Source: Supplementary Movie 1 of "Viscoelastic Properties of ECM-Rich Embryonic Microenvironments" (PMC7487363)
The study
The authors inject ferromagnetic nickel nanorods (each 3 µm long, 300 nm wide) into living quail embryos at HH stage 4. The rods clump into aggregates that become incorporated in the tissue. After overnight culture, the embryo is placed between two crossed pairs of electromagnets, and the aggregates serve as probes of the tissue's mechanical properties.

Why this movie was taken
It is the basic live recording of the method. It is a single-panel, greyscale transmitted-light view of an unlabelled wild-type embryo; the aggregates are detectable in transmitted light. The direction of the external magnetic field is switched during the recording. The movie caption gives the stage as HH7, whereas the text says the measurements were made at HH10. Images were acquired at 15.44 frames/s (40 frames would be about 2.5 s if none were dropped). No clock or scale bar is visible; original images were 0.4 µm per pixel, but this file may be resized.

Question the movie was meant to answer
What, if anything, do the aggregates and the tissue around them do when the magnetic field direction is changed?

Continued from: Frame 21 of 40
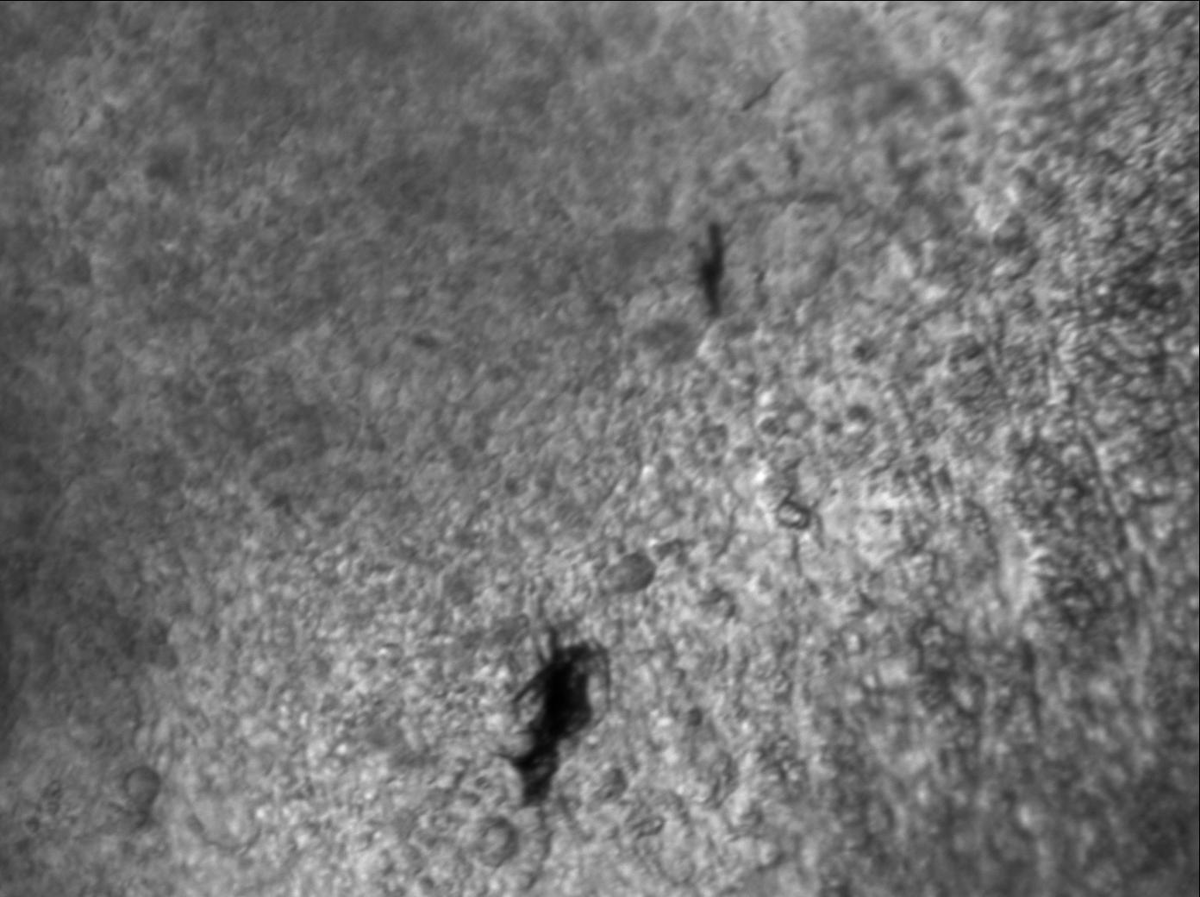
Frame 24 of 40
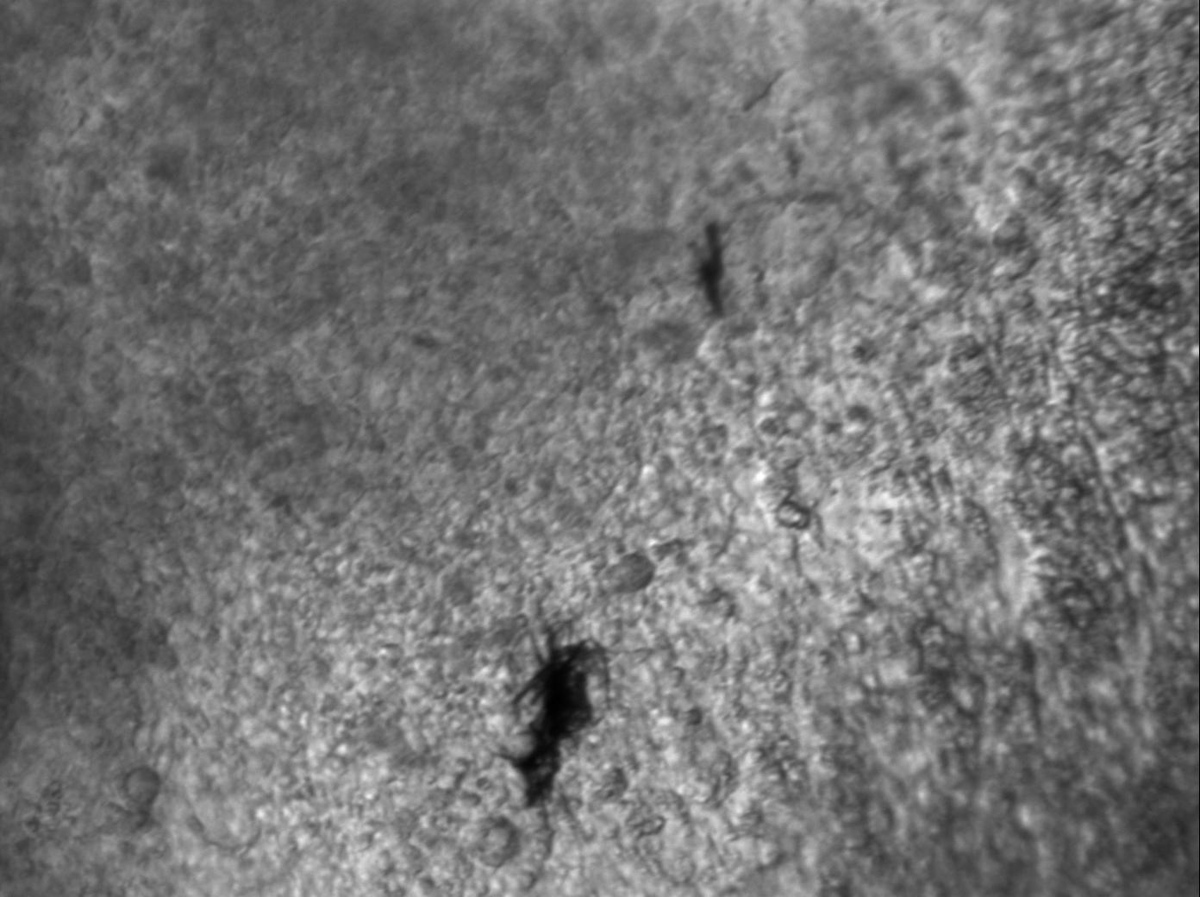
The tissue finishes yielding to the third twist with a slowing creep. The slender aggregate turns a further 2.5° counterclockwise by frame 22, just over 1° by frame 23 and almost nothing by frame 24, ending upright with its lower end slightly past vertical. Frame 21 therefore caught the end of the fast turn and not the final pose. The large aggregate creeps by nearly 2° over the same interval.

Cells around the large aggregate follow the same course: they move on by almost half as much again as they had shifted from rest by frame 21, then stop. Tissue and aggregate therefore approach balance together over roughly 0.15–0.2 s, as expected if viscous drag from matrix fluid and cytoplasm slows the stretching of an elastic network. A slowly rising field could contribute, and alignment with the field could also limit the turn.

Displacement is largest next to the aggregate and shrinks to a small fraction about two aggregate lengths away, so the held strain is concentrated but not confined to its border.

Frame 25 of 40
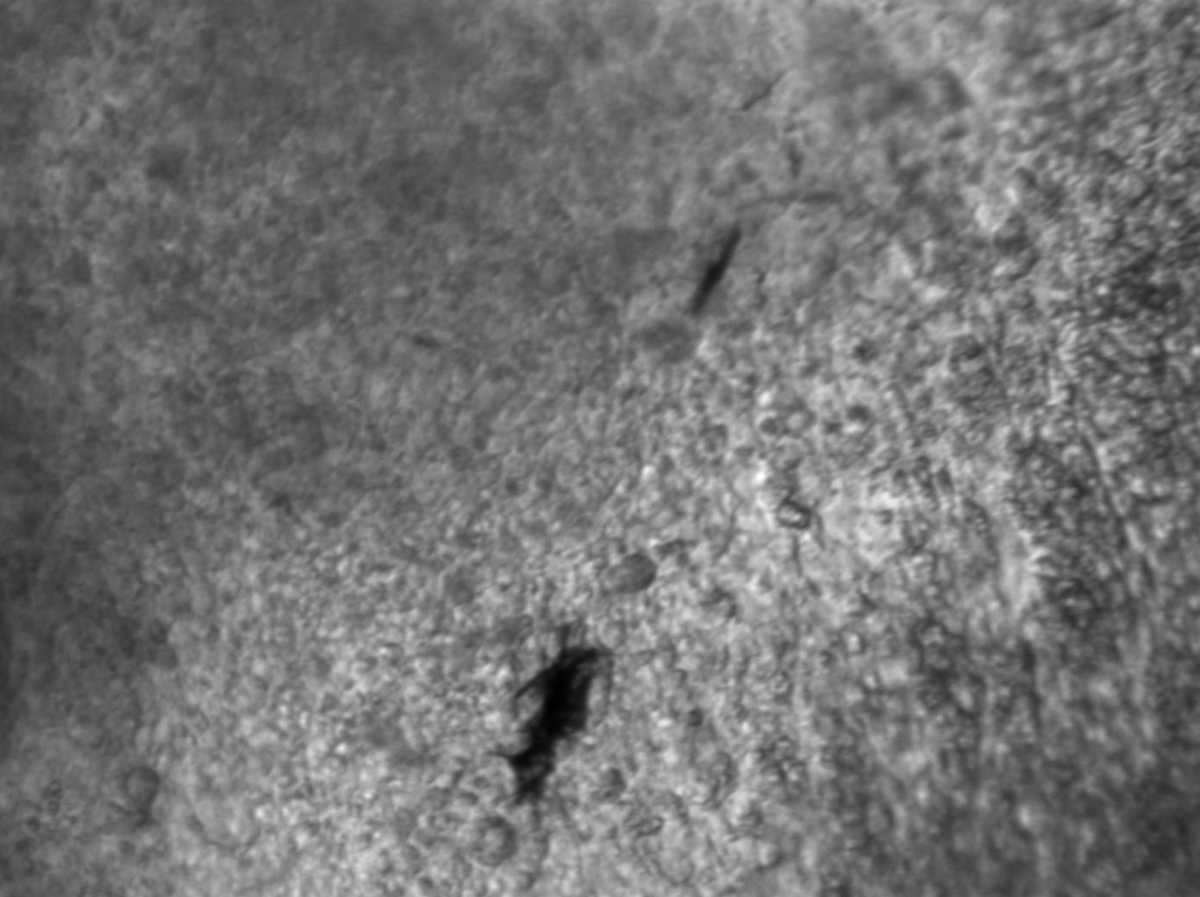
The tissue lets both aggregates swing back a third time, so its response has repeated through three turns and returns with no visible weakening. Within one frame interval (about 65 ms), the slender aggregate rotates clockwise by nearly 30° about its centre and loses its side projection, as on earlier returns. The large one turns about 7° the same way, its lower tip moving most clearly.

The surrounding matrix and cell contacts therefore probably accumulate little permanent strain, although a redirected field could drive the same return.

The large aggregate's fine upper spikes seem to change direction more than its body, so its outer rods may pivot or bend separately, or the whole may tilt. If so, its overall turn partly reflects its internal give and is not a clean measure of local stiffness. Cells bordering it, and the rounded cell farther off, swing clockwise in the same step. The tissue strain is therefore taken off and reversed as fast as the aggregate turns.

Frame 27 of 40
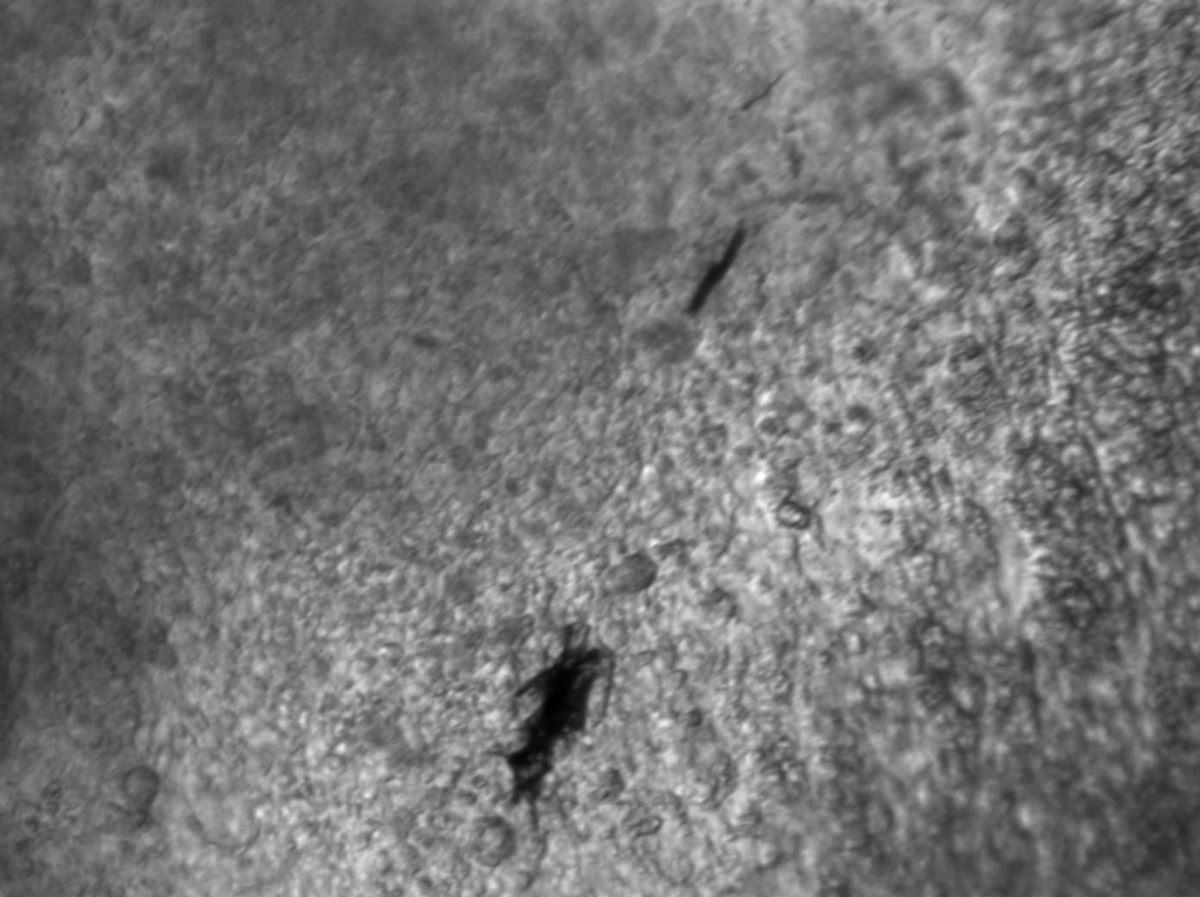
The tissue finishes most of its third return with a small, slower tail. The slender aggregate, already swung back by frame 25, leans about 5° further clockwise by frame 27, some 4° in the first frame interval and 1° in the second, and sharpens into a straight rod. The large aggregate turns about 2°. A similar tail followed the earlier turns, so it belongs to the response: fluid-filled matrix and cytoplasm probably delay the final approach to an elastic or magnetic balance. With so few frames, exposure blur in frame 25 could account for part of it.

The slender aggregate's pose closely resembles the one it held after the second return, which again suggests little permanent strain near it.

The large aggregate's upper spikes and lower tip become clearer, but so does the cell texture around them, so a focus change probably contributes and my suggestion that its outer rods pivot separately is weaker. The rounded cell and its neighbours creep clockwise along with the large aggregate, so the slow phase involves the tissue and not only the aggregates.

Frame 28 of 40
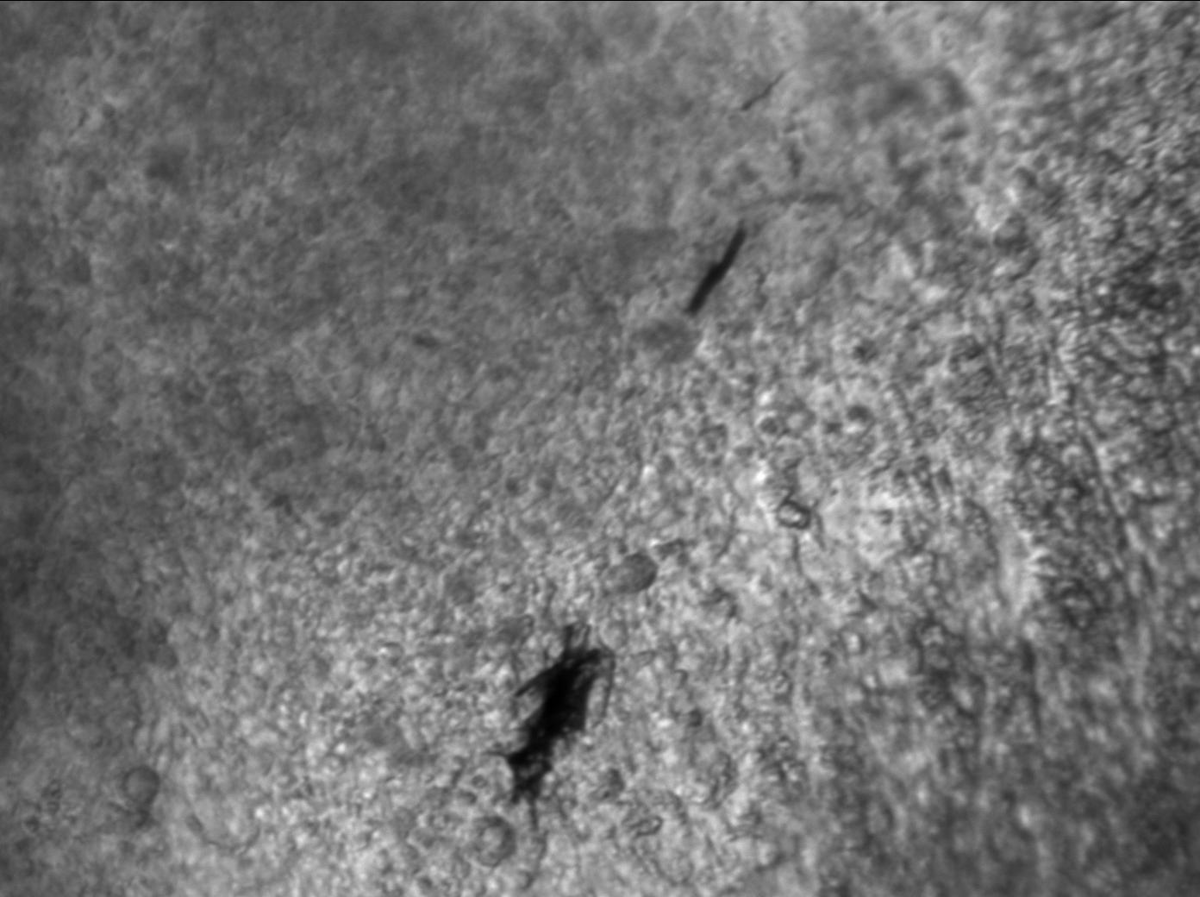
The tissue has almost stopped moving after its third return. Between frames 27 and 28 the slender aggregate turns by only about half a degree, and the large one keeps its spikes and lower tip with a similarly tiny turn, so the tail seen up to frame 27 has nearly ended. Whatever delayed the final approach, probably drag from fluid-filled matrix and cytoplasm, therefore acted mainly over the first one or two tenths of a second.

The rounded cell and the cells bordering the large aggregate also hold their shifted places, with no sign of delayed strain spreading outward or of active contraction in response to the twist. One frame interval (about 65 ms) is too short to exclude slower creep or a cellular response. Both aggregates lean past the pose they had before the first switch, so stretched matrix and adhesions probably balance a steady torque here and are not relaxed.

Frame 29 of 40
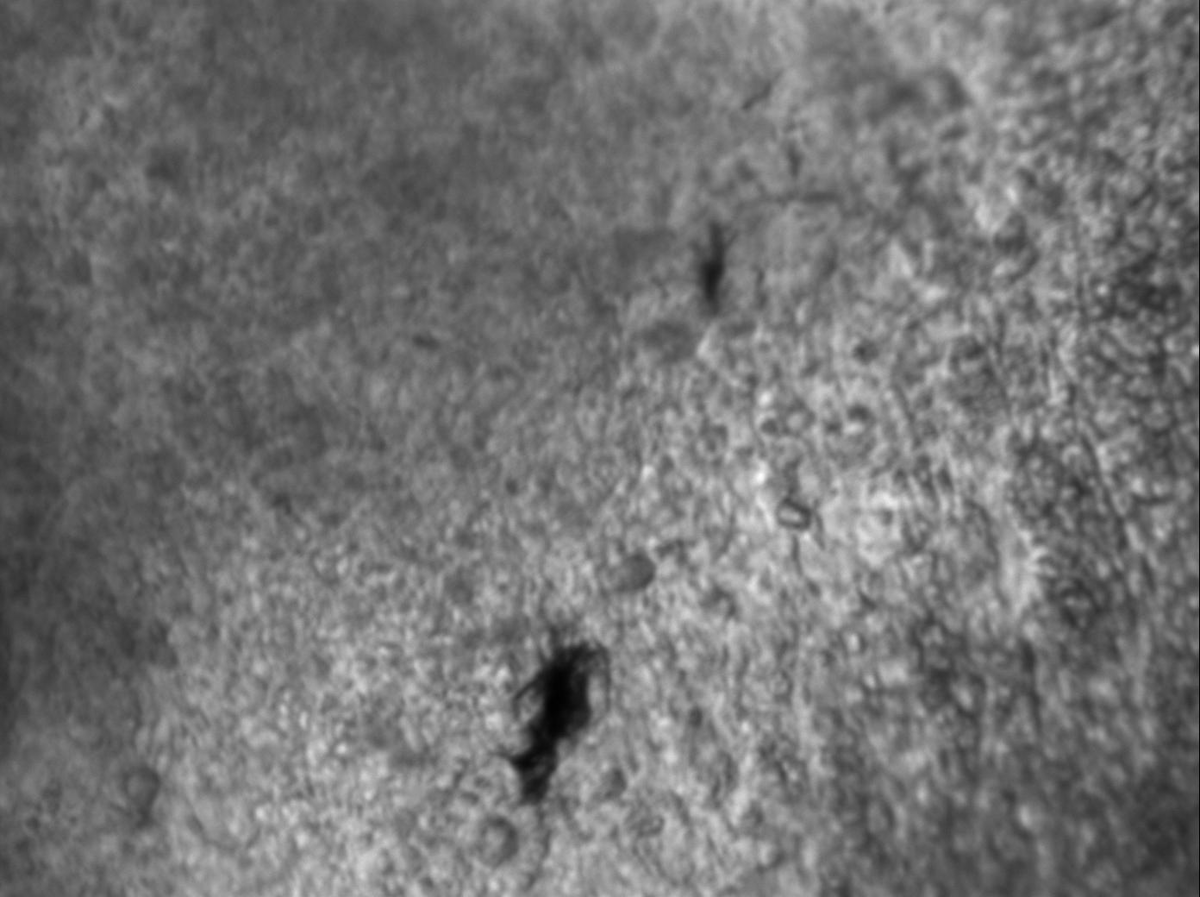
The tissue yields to a fourth twist after only a brief rest, with no visible sign that earlier cycles have torn or stiffened it. Within one frame interval (about 65 ms), the slender aggregate turns counterclockwise by roughly 27° to near upright around an almost fixed centre, and its side projection returns. The large aggregate turns about 6°, its lower tip and upper shoulder shifting in opposite directions, so it too is mainly twisted in place, shearing adjoining matrix and cell contacts.

Counterclockwise turns have now begun around frames 4, 13, 20 and 29, with returns around 8, 17 and 25. This near-regular alternation fits an imposed field cycle much better than cellular contraction.

Cells around the large aggregate swing with it, including the nearby rounded one. Fine texture softens even far from both aggregates, so a brief focus change or jolt accompanies the switch; it cannot by itself create a swirl of cells around each aggregate. Blur on the slender aggregate leaves its resting angle uncertain.

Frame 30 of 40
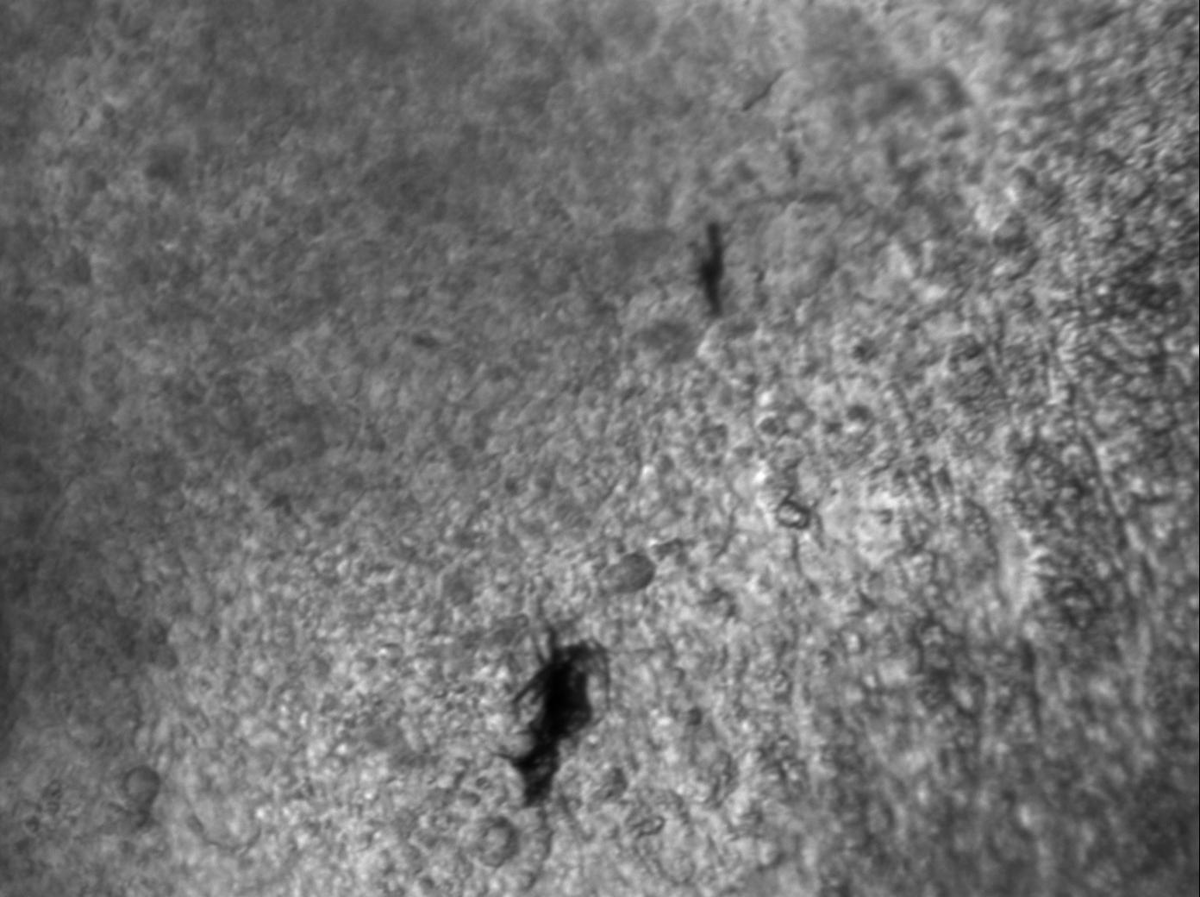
The tissue completes most of its fourth yield with the same tail as before. Within one more frame interval (about 65 ms), the slender aggregate turns about 5° further counterclockwise, its lower end swinging slightly past upright while its centre stays put. That nearly matches the pose it held in the third plateau, so the nearby matrix and cell contacts probably still resist much as they did, although alignment with the same field direction would also give a repeatable end point.

The large aggregate's body turns about 2°. Its upper spikes sharpen, but so do the rounded cell and texture far from either aggregate, so recovery from a brief whole-field blur explains much of this. That blur coincided with the twist, perhaps because field switching jolted the specimen or focus, and it also makes the size of the slender aggregate's tail less certain.

Cells around the large aggregate slide further counterclockwise in this step and take up nearly the positions they held in earlier counterclockwise plateaus. The tissue strain, like the aggregate's pose, therefore repeats. One settled frame cannot reveal creep.

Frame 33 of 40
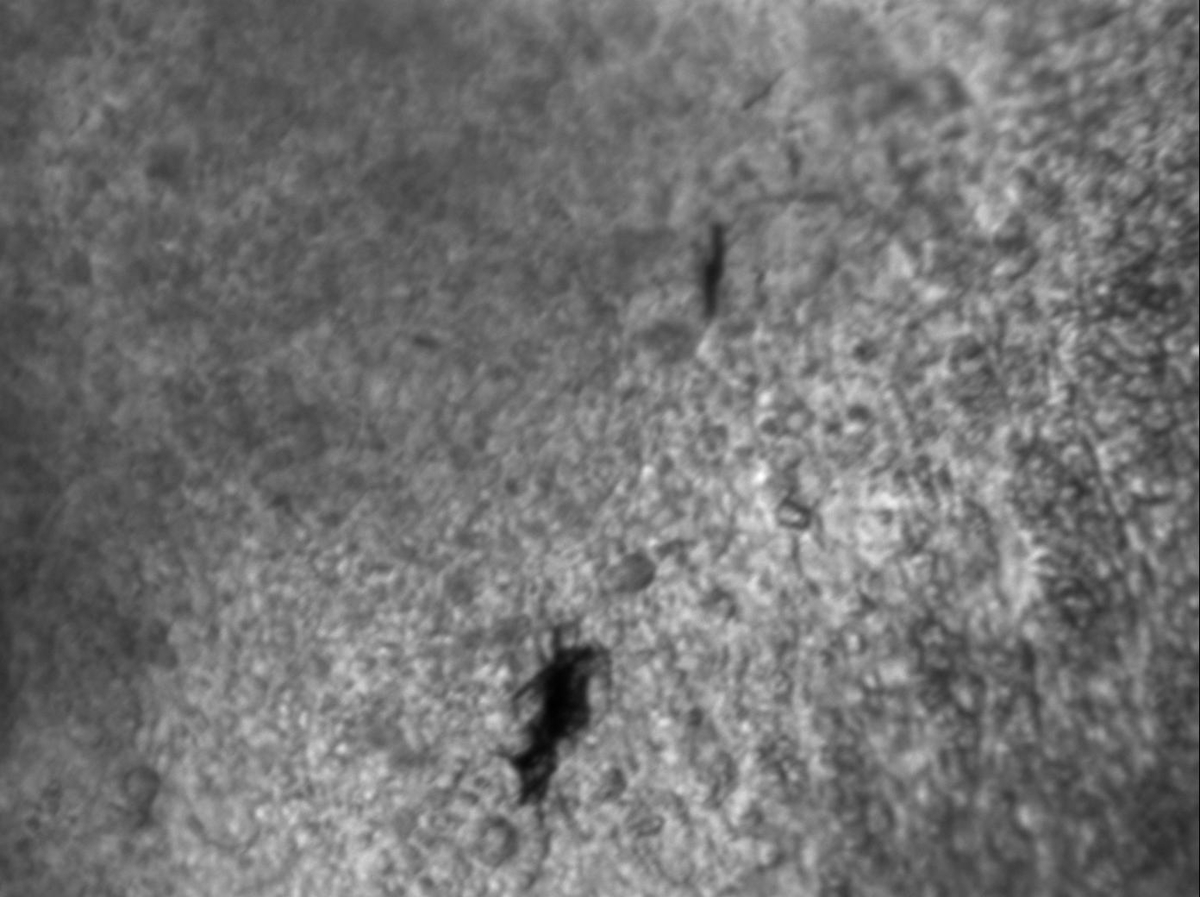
The tissue creeps slightly under its fourth load, then begins a fourth return. Through frame 32 the slender aggregate turns about 2° further counterclockwise and neighbouring cells follow, slowing as in earlier plateaus. In the last frame step it turns clockwise about its centre by only some 8°, to just past upright, and its side projection fades. The large aggregate turns about 4° the same way, its upper spikes and lower tip shifting in opposite directions.

Earlier returns covered 25–30° within a step or two, so either the exposure caught this one partway or the drive behind it is weaker. One frame cannot decide, nor show whether local matrix and cell contacts have become stiffer or more viscous.

Returns now start at about frames 8, 17, 25 and 33, an even spacing of about 0.5 s that strongly suggests an imposed field cycle. Texture softens across the whole field, as it did at the fourth twist, so switching may jolt the specimen or focus. Cells around the large aggregate, including the rounded one, have already moved more than halfway back toward their original places, so strain is being released in the tissue as well as at the aggregates.

